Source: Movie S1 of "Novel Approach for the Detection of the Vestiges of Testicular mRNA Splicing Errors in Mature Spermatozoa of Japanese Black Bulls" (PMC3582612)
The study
The authors ask whether RNA recovered from bull spermatozoa can replace testis tissue as a sample for checking how ADCY10 mRNA was spliced. ADCY10 makes cAMP, a regulator of sperm motility. They extract RNA from washed spermatozoa, amplify and clone ADCY10 fragments, and compare bulls.

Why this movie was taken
It is a check of the sperm preparation before RNA extraction. Ejaculated spermatozoa from one bull (bull #2, over 1 year old) had been frozen, then thawed, washed once through a two-step Percoll gradient (60% and 30%), and washed once by centrifugation in PBS containing polyvinyl alcohol. The pellet was resuspended in that buffer and filmed on a heated stage at 38.5°C with a CCD camera. It is a single bright-field view, with no stain or fluorescent marker. Frame interval, playback speed and scale are not stated, and no clock or scale bar is visible in the first and last frames.

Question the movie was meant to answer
What kinds of cells are present in the sample after washing?

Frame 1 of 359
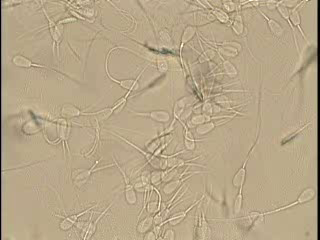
These are bull spermatozoa, cells stripped down for delivering DNA. Each has a flat, paddle-shaped head holding tightly packed chromatin under an acrosomal cap, a midpiece wrapped in mitochondria, and a long flagellum driven by dynein sliding on the axoneme. In mammalian sperm generally, bicarbonate and calcium stimulate ADCY10 to make cAMP, which activates PKA and supports beating. Mature sperm are essentially transcriptionally silent, so their sparse RNA is mostly left over from the testis. A few leukocytes, epithelial cells or round germ cells could therefore swamp it, and the movie asks whether the Percoll wash left any behind.

In this frame, nearly every cell that can be identified has a sperm head and tail, and no large, round nucleated cell is evident. A small, granular rounded body near the upper centre is no bigger than a sperm head; it may be a defocused head or debris. Dark streaks are probably heads seen edge-on, though debris is possible.

Many sperm are crowded together with their tails splayed, probably through agglutination or pelleting, while others lie singly. Some flagella are curved and others fade out, which could reflect beating or lie outside focus. One still frame cannot establish motility or survival after thawing.

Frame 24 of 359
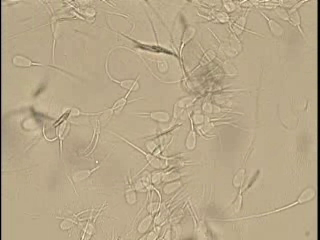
Many of these spermatozoa are alive and motile after thawing and washing, which the first frame could not show. Several heads stay put while their flagella swing from side to side, including cells in the left-hand group and the single sperm below it. These cells are probably stuck to the glass or to neighbours, so dynein-driven bending waves move the tail without carrying the cell forward. Other sperm cross open areas within a few frames, as free swimmers do, while the far-left cell barely changes and may be immotile.

Most dark streaks now look like edge-on heads of rolling or tilted sperm, since they appear and vanish. The one near the upper centre persists, but its far end hooks and straightens about every three to four frames, so at least one beating sperm is held there. Some doubled tails are probably successive beat positions blended in one frame.

At the edge of the central cluster, a sperm swings its flagellum out beneath the small rounded body, and by the end that tail arcs past it. The body itself stays in place, still unidentified, and no clearly identifiable large round cell has come into view.

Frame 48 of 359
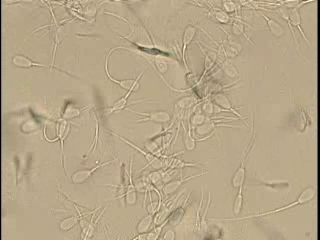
The tethered spermatozoa keep beating without moving away, so their axonemes are still getting ATP and holding the cells stuck has not stopped the dynein motors. The single sperm below the left-hand group swings its tail and its head outline sharpens and fades, probably because the beat rocks the flat head. Plain PBS usually lacks glucose and bicarbonate, so the beating probably runs on internal reserves and basal cAMP, though the buffer's full recipe is not given.

Motility is uneven: the far-left sperm and the one with a long curved tail at lower right hold nearly the same shape, so both are probably immotile, perhaps from freezing injury. Beside the paired heads at lower right, a narrow, dark head swings through the same sequence of angles about every six frames. That regularity points to one sperm turning on the spot, not a series of passing swimmers.

The tails over the central cluster shift and show heads between them, but the dark shadow beneath is as deep as before, so a hidden round cell there is neither supported nor excluded. The small rounded body remains stationary, and a cluster sperm's flagellum now lies in a steady arc past it.

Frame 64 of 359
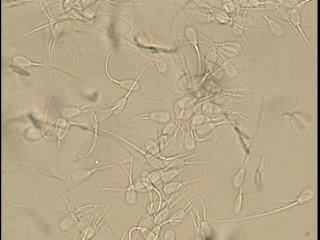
The beating is three-dimensional: flagella turn heads on their long axis as well as swinging sideways. Beside the far-right edge, narrow dark profiles alternate with pale, flat outlines at nearly the same spot, best explained by paddle-shaped heads rolling, although different swimmers passing through could contribute. The sperm above the central cluster pivots near its head, its tail swinging from one side to the other, so it is still anchored and driving bends.

A dark, narrow head pressed against the left-hand group turns, then is gone, probably a swimmer that was briefly obstructed and slipped free. The far-left sperm and the long-tailed one at lower right still hold their shapes, strengthening the case that they are immotile.

The small rounded body now has a smoother oval outline matching nearby sperm heads, which favours a sperm head, though no attached tail can be traced with certainty. No large round cell has appeared.

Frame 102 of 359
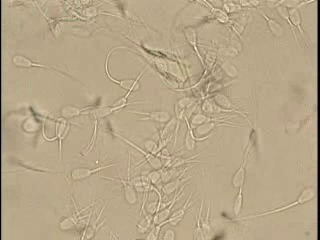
The sample still holds two functional groups: beating sperm, both tethered and swimming, and sperm whose flagella no longer cycle. A narrow head passes just beneath the far-left sperm and another briefly crosses the left-hand group, yet the far-left cell keeps its position and tail shape, so it is probably both immotile and attached to the glass. The long arched tail left of the central cluster and the hooked tail in the left-hand group also largely keep their curves. Freezing or osmotic injury could have bent or stiffened them, but this view cannot reveal the cause.

The sperm that was turning beside the lower-right pair, or one replacing it, keeps turning and works its way up along their flagella toward the cluster, so its thrust goes mostly into rotation with little forward progress. The single sperm below the left-hand group still rocks. The dark profile beside that group persists, showing that some edge-on heads are held in place rather than swimming past.

Overlapping narrow heads and tails now obscure the small rounded body, leaving its identity unresolved. A blurred dark spot near the far-left tail shifts slightly, perhaps an out-of-focus head. No large round cell is evident.

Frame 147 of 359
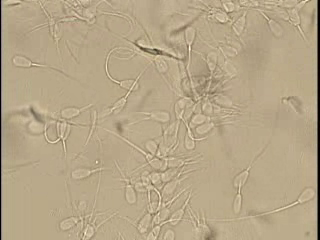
Anchored cells stay in place while other sperm move among them, so motility persists with no visible sign that the sample is tiring. The turning sperm that had climbed the flagella of the lower-right pair is probably the one now at the edge of the central cluster, still swinging between a compact dark head and a longer, tailed profile. A dark head right of the left-hand group also only creeps along, changing its angle and staying blurred. Both are probably live, weakly progressive sperm turning above the focal plane.

The far-left and long-tailed sperm keep their shapes, and the anchored sperm above the central cluster still swings its tail.

The small rounded body is uncovered again as a head-sized oval, which favours a sperm head. The line running past it into the cluster is not clearly its own flagellum: it lies where the tail of the neighbouring cluster sperm had curved, slightly straightened. The heads and tails over the cluster's shadow keep changing outline, but the shadow itself stays, so a hidden round cell cannot be excluded there.

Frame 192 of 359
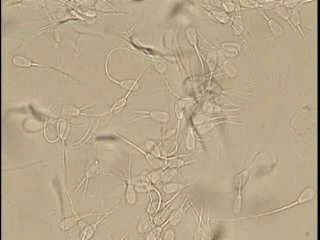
The single sperm below the left-hand group has pivoted well past a right angle around its neck, while its tail kept beating. The tail first points toward the central cluster, then sweeps down and back, and the head swings to the opposite side. So this cell is probably held at one small spot near the neck, and the asymmetric thrust of the flagellum turns it. Tethered human sperm likewise revolve about their attachment when the beat is asymmetric [PMC5680276]. I had described it only as rocking; its attachment leaves it free to rotate.

The dark head right of the left-hand group comes into sharp edge-on focus, blurs and refocuses nearby at new angles. That fits a live sperm rolling or circling in a small area better than passive drift, though successive swimmers could look the same. At lower right, the flagellum of the paired sperm bends afresh as others pass, while the far-left and long-tailed cells still hold their shapes.

The line past the small rounded body into the cluster is now clearer, but it runs along the body's side and on beyond it, as a neighbour's tail would. The body's size and outline still favour a sperm head. No round cell is evident.

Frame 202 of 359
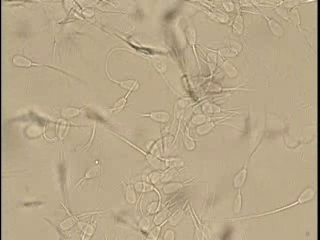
The dark streak near the upper centre keeps working like a live, tethered sperm and not debris. Its far end hooks over and straightens within a few frames, as it has from the start, so dynein motors are still bending an axoneme there. A straight, tail-like line runs from it toward the upper-left group, as in earlier frames; it may be the tilted cell's own flagellum, although a neighbour's overlapping tail could supply it.

The sperm just left of the central cluster keeps its head in place while its tail changes position between frames, so it too is beating while anchored. The single sperm below the left-hand group keeps the direction reached by its pivot, its head now lying opposite its first position. A narrow head moves down into the cluster from above, and heads and crossing tails show over the rounded shadow, which itself stays dark. Overlapping sperm remain likelier than a hidden round cell, but the shadow is not resolved. Above the lower-right pair, a blurred profile moves steadily away, as a slow out-of-focus swimmer might. The far-left and long-tailed sperm remain still.

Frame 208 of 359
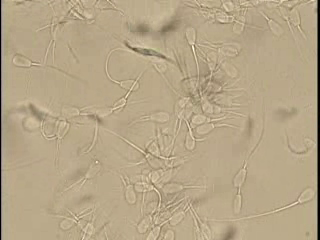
The anchored sperm repeat their movements on the spot. The cell just left of the central cluster swings its flagellum through straight and curved positions while its head stays fixed, so dynein is still driving bends. The streak near the upper centre alternates between a twisted, hooked outline and a broader spindle, which suggests a tilted cell rolling back and forth. It is longer than one flat head, so it may be two overlapping cells or a head plus midpiece. The straight line toward the upper-left group fades as a blurred head comes close above the streak, so its loss from view says little about whose tail it is.

Two dark profiles near the lower left have moved off or out of focus, as fast swimmers would. At the top of the central cluster, the narrow head disappears and a shifting fan of flagella shows there.

The line past the small rounded body stays fixed while nearby tails beat. It skirts the body's side, so it probably belongs to a cluster sperm with an unmoving outer tail and tells little about the body itself. No round cell is evident.

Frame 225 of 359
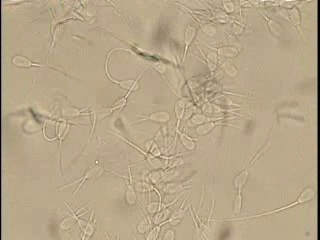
Free swimmers keep passing among the anchored sperm, and one seems to slow or become caught. A blurred, narrow dark head moves away from the tails of the left-hand group, then becomes a broader, rounded shape with a tapering end and stays in nearly the same spot. That fits a paddle-shaped head rolling from edge to face, probably held above the focal plane. Its taper favours a sperm over a round cell, though a second cell arriving there is possible.

Along the central cluster, a narrow swimmer turns and moves past the tail fan before blurring. The anchored sperm above that cluster swings its tail to the other side, so dynein-driven bending continues.

The line joining the streak to the upper-left group is visible again now that the blurred head above it has moved on, running straight on from the streak's unhooked end. It may be that cell's flagellum, although an overlapping neighbour could still supply it. The far-left and long-tailed sperm remain still.

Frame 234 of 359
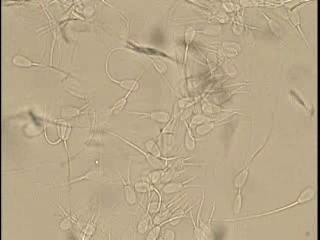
The sperm that seemed caught beside the left-hand group is still rolling. Its blurred, tapered head stays nearly in place, sharpens, turns into a narrow edge-on profile, and then blurs into faint streaks nearby, as if it were turning or moving off. That change from broad to narrow confirms a flat, paddle-shaped head and rules against a round cell there.

Near the far-right edge, a head alternates between narrow dark profiles and faint outlines while staying in one small region. This is probably a sperm rolling or circling as its flagellum beats, although several swimmers could be trading places.

The upper-centre streak ends the interval with a forked tip, so overlapping cells or two blended beat positions remain possible. The small rounded body, again uncovered, looks like a teardrop, which makes it very probably a sperm head. Its narrow end lies up under the streak, away from the cluster, so the line running into the cluster merely passes along its side and its own flagellum is not identified. The far-left and long-tailed sperm hold their shapes, and no round cell is evident.

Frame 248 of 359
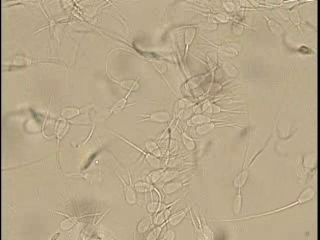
A swimmer has just knocked into the far-left sperm. A dark head reaches that cell's head, and the whole cell then tips about its attached head, so its tail, which sloped about 24 degrees downward, now lies within roughly 10 degrees of level. Head and tail turn together and the tail keeps its gentle curve, as expected if a rigid, non-beating cell were pushed.

A narrow, edge-on head is back beside the left-hand group's tails almost at once: it bends at one end, blurs, then sharpens further down near the single sperm. It is probably the same sperm that was rolling there, lingering or circling, although a second cell could have replaced it. The single sperm has turned further about its neck, its tail now pointing away from the cluster. Another head crosses the space above the left-hand group and is lost within a few frames.

Near the far-right edge, a sperm arrives with a strongly curved flagellum, consistent with an active bend. The upper-centre streak again hooks, now at the end where the line meets it, while another faint line leaves its opposite end, favouring two overlapping sperm. A rounded outline in the cluster is probably a curved flagellum crossing heads; no clear round cell is evident.

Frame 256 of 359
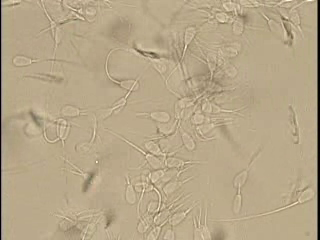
The anchored sperm above the central cluster bends its flagellum deeply, from nearly straight to an arch sweeping toward the small rounded body, while its head stays put. Dynein is therefore still sliding the axoneme hard enough to make large bends. The upper-centre streak alternates between hooked and straight several times, and when straight, lines leave both ends, again suggesting overlapping sperm with at least one beating.

At far left, the swimmer that bumped the still cell slides off and lies below as a narrow profile. The uncovered cell stays tipped, its tail only about 7 degrees from level, so the cell as a whole has turned and it does not spring back at once. The narrow head beside the left-hand group moves onto the single sperm below and lies across its head as a dark profile. The single sperm continues turning the same way about its neck, its tail now rising toward the left-hand group.

Swimmers along the right edge keep turning and changing places. The long-tailed sperm remains still. A soft, rounded shadow above the streak is probably an out-of-focus sperm, though it cannot be identified; no clear round cell is evident.

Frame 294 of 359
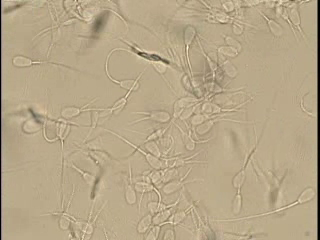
The tethered and swimming sperm both keep beating, so the axonemes still have ATP. The anchored sperm above the central cluster swings its tail from its deep arch to nearly straight down while its head stays put. Along the right edge, a sperm alternates between narrow and flat profiles, then only a curved flagellum remains at the border, as if the cell had rolled and swum out of view.

Near the upper-left group, the soft, rounded shadow moves, sharpens and stretches over successive frames into a dense, elongated profile, so it is very probably a tilted sperm coming into focus and not a round cell. The streak below goes on hooking and straightening every few frames, and when straight it shows two intertwined dark strands, strengthening the case for overlapping sperm.

The single sperm below the left-hand group shows its flat head again, with a dark profile now beside it, so two cells are present there. The far-left sperm stays tipped at first, then settles part of the way back toward its old slope with no beat visible. The long-tailed sperm remains still. A rounded shadow persists in the cluster behind crossing tails; overlapping heads are likelier, but a hidden round cell cannot be excluded.

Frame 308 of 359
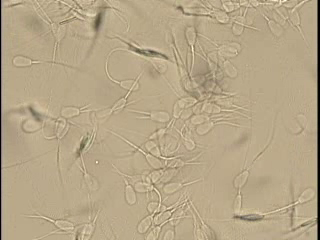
The sperm still beat strongly, and most of the action is in place. The anchored sperm above the central cluster tilts its head, sweeps its tail to one side, then brings it back nearly straight down, so its axoneme is still bending both ways. At lower left, a sperm turns about a quarter turn and ends with its tail trailing sideways, probably pivoting on a small attachment as the single sperm does. That single sperm keeps turning about its neck, its tail now swinging up toward the left-hand group. The upper-centre streak is still hooking and straightening.

At lower right, narrow swimmers repeatedly cross the long-tailed sperm, and one ends lying over its flagellum. The cell keeps its place and curve, supporting firm attachment without beating. The dark profile below the single sperm is replaced by one over its tail, either the same visitor or another.

Near the upper-left group, the dense profile now trails a thin extension, further evidence for a tilted sperm. The cluster's shadow persists, but no round cell is evident.

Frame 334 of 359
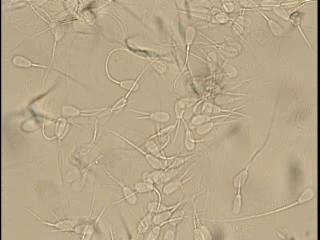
The long-tailed sperm at lower right lies uncovered again with the same curve after its visitors swam off, so contact with passing cells neither freed it nor started a beat. The far-left sperm's head stays attached but the whole cell tilts, tail sinking to and slightly past its old slope before and while a blurred head passes over it. Since it moves as one stiff piece, slow settling plus a passive push is likelier than beating, though very weak activity cannot be excluded.

Active cells keep bending and turning. The anchored sperm above the central cluster tilts its head and ends with its tail curving to one side. The single sperm below the left-hand group continues its turn in one direction: its tail passes through pointing straight up at that group and comes round toward the central cluster again, while narrow heads cross it. It has made most of a full turn, so its flagellum keeps pushing with the same bias. A second narrow head has just joined the dark profile beside that group.

Near the upper-left group, the dense profile becomes a shorter, rounded outline, probably a sperm turning, though its extension is no longer clear. The cluster's shadow persists behind changing heads and tails; no clear round cell is evident.

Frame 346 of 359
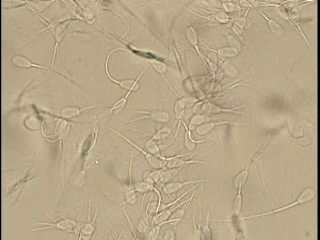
Free sperm are still making directed progress, the clearest sign yet of active swimming and not drift. In the open area right of the central cluster, a blurred head climbs past the paired sperm over successive frames, trailing its tail behind it, then blurs out as it probably turns or leaves the focal plane. A wavy flagellum appears close by at the end, from this cell or another.

Beside the left-hand group, the second narrow head disappears while the first stays, so the newcomer was probably only briefly caught. Another narrow head moves off leftward from the single sperm, and a dark one later takes its place.

The anchored sperm above the central cluster swings its tail across to the other side. The long-tailed sperm keeps its curve despite a new visitor. Near the upper-left group, the dense profile gives way to a pale, flat head, supporting the reading of a turning sperm. Curved tails still overlie the cluster's shadow; no clear round cell is evident.

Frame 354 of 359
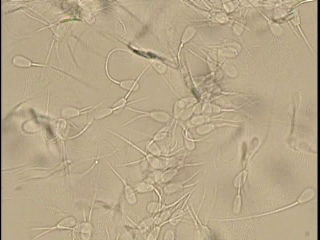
A free sperm rolls as it swims, and here one can be followed through both views. Beside the paired sperm at lower right, a head appears pale and flat, turns narrow and dark, then climbs over the upper cell. Its steady advance, about half a head length per frame, makes one rolling swimmer likelier than several trading places, as I had allowed for similar profiles. Another narrow head leaves the pair toward the right edge.

The anchored sperm above the central cluster tilts its head the other way and bows its tail into a new arch, so dynein still reverses its bends. Crossing tails and a narrow head now stand out over that cluster, but the shadow beneath is as dark as before, so overlapping sperm are likely and not proved.

The single sperm keeps its place below the left-hand group until the last frame of this interval, when its head drops from view and only a faint tail is left. It may have come free or tipped out of focus. Meanwhile another sperm swims in from the left, rolling as it comes, and its head now lies just above the vacated spot. The far-left and long-tailed sperm hold their shapes; no clear round cell is evident.

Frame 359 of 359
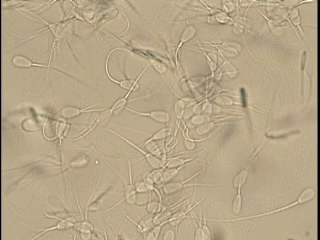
The sample ends as a mix of swimming, anchored and immotile sperm. The swimmer that climbed over the paired sperm turns from flat to edge-on, blurs, and emerges sharply beside the central cluster with its tail trailing behind. That is sustained forward propulsion. Another sperm, bent at first, moves in from the right and reaches the pair's flagella, while the far-left and long-tailed cells hold their shapes.

The flat head now below the left-hand group, rocking between edge-on and face-on, is the newcomer that swam in from the left, with its tail trailing back that way. The single sperm has not reappeared, so it probably came free, though it could be out of focus.

The rounded shadow in the upper cluster, framed by curved tails, has not moved; stacked heads and flagella remain likelier than a round cell. Every clearly identifiable cell has been a sperm, as the RNA work needs, but unstained bright-field views of one small area cannot exclude rare round cells or ones hidden in clumps.

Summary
Bull sperm swim when dynein, powered by ATP, slides axonemal microtubules and bends the flagellum. Bicarbonate-stimulated ADCY10 is known to support this through cAMP and PKA, but the movie does not test that pathway. Times are frame numbers because no interval is given.

At frame 1 the sperm are crowded, some singly and many in clumps. By frame 24 many are clearly beating after thawing and washing. Anchored cells bend their flagella repeatedly without advancing: the sperm above the central cluster swings its tail throughout, and the upper-centre streak hooks and straightens every few frames from the start. The single sperm below the left-hand group turns about its neck through most of a full circle in frames 164–353, then is lost from view. Another sperm turns beside the lower-right pair about every six frames in frames 24–64. Free sperm roll between flat and edge-on views, and one makes sustained forward progress in frames 350–359. The long-tailed sperm at lower right keeps its curve. The far-left sperm shows no beat, but it tips as one stiff piece by almost 20 degrees when a swimmer bumps it near frame 242, and returns by about frame 320. Motility persists to the end with no obvious decline.

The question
The movie answers partly. Every clearly identifiable cell is a sperm, with a paddle-shaped head, a flagellum or both, and motile and apparently immotile cells coexist. Frames 1, 147, 225, 308 and 359 show this composition. The small rounded body is head-sized and teardrop-shaped by frame 234, a rounded blur beside the left-hand group turns edge-on, and a soft shadow near the upper-left group stretches into an elongated profile by frame 294, so all three are very probably sperm. The line beside the small body belongs to a neighbour, so its own flagellum was not found. No leukocyte, epithelial cell or round germ cell is evident. However, a dark patch about two head lengths wide in the upper central cluster stays in place throughout and could hide one. One small, unstained field also cannot exclude rare contaminants that could contribute RNA.

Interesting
First, anchored sperm keep beating, and one revolves about its neck, always in the same direction (frames 164–353). Tethered human sperm revolve when a second harmonic makes the beat asymmetric [PMC5680276]; a similar bias is plausible here. Sticky, freeze-altered membranes could bind glass. I am confident of the anchoring and turning, not their cause. Compare fresh and thawed sperm on coated and uncoated glass, with high-speed flagellar tracking and membrane-integrity stains.

Second, many clustered heads lie side by side with tails pointing the same way (frames 1, 225, 359). Frozen-thawed Japanese Black bull sperm can agglutinate head to head without added inducers, and agglutinated cells stay viable longer [PMC7463926]. Packing by pelleting or flow is the alternative. Movies S2 and S3, of other bulls just after thawing and at lower magnification, show mostly dispersed sperm, but bull and preparation may both differ. Vary centrifugation and dilution, and film during loading.

Third, some sperm are stiff: the arched tail left of the central cluster and the long tail at lower right hold their curves from frame 1 to 359, and the far-left cell swings like a rigid rod when pushed. Osmotic injury, ATP loss or a rigor-like axoneme could explain this. I am confident of the persistent shapes, less so of the damage. Test with viability and mitochondrial dyes, osmotic shifts, and ATP plus cAMP after demembranation.

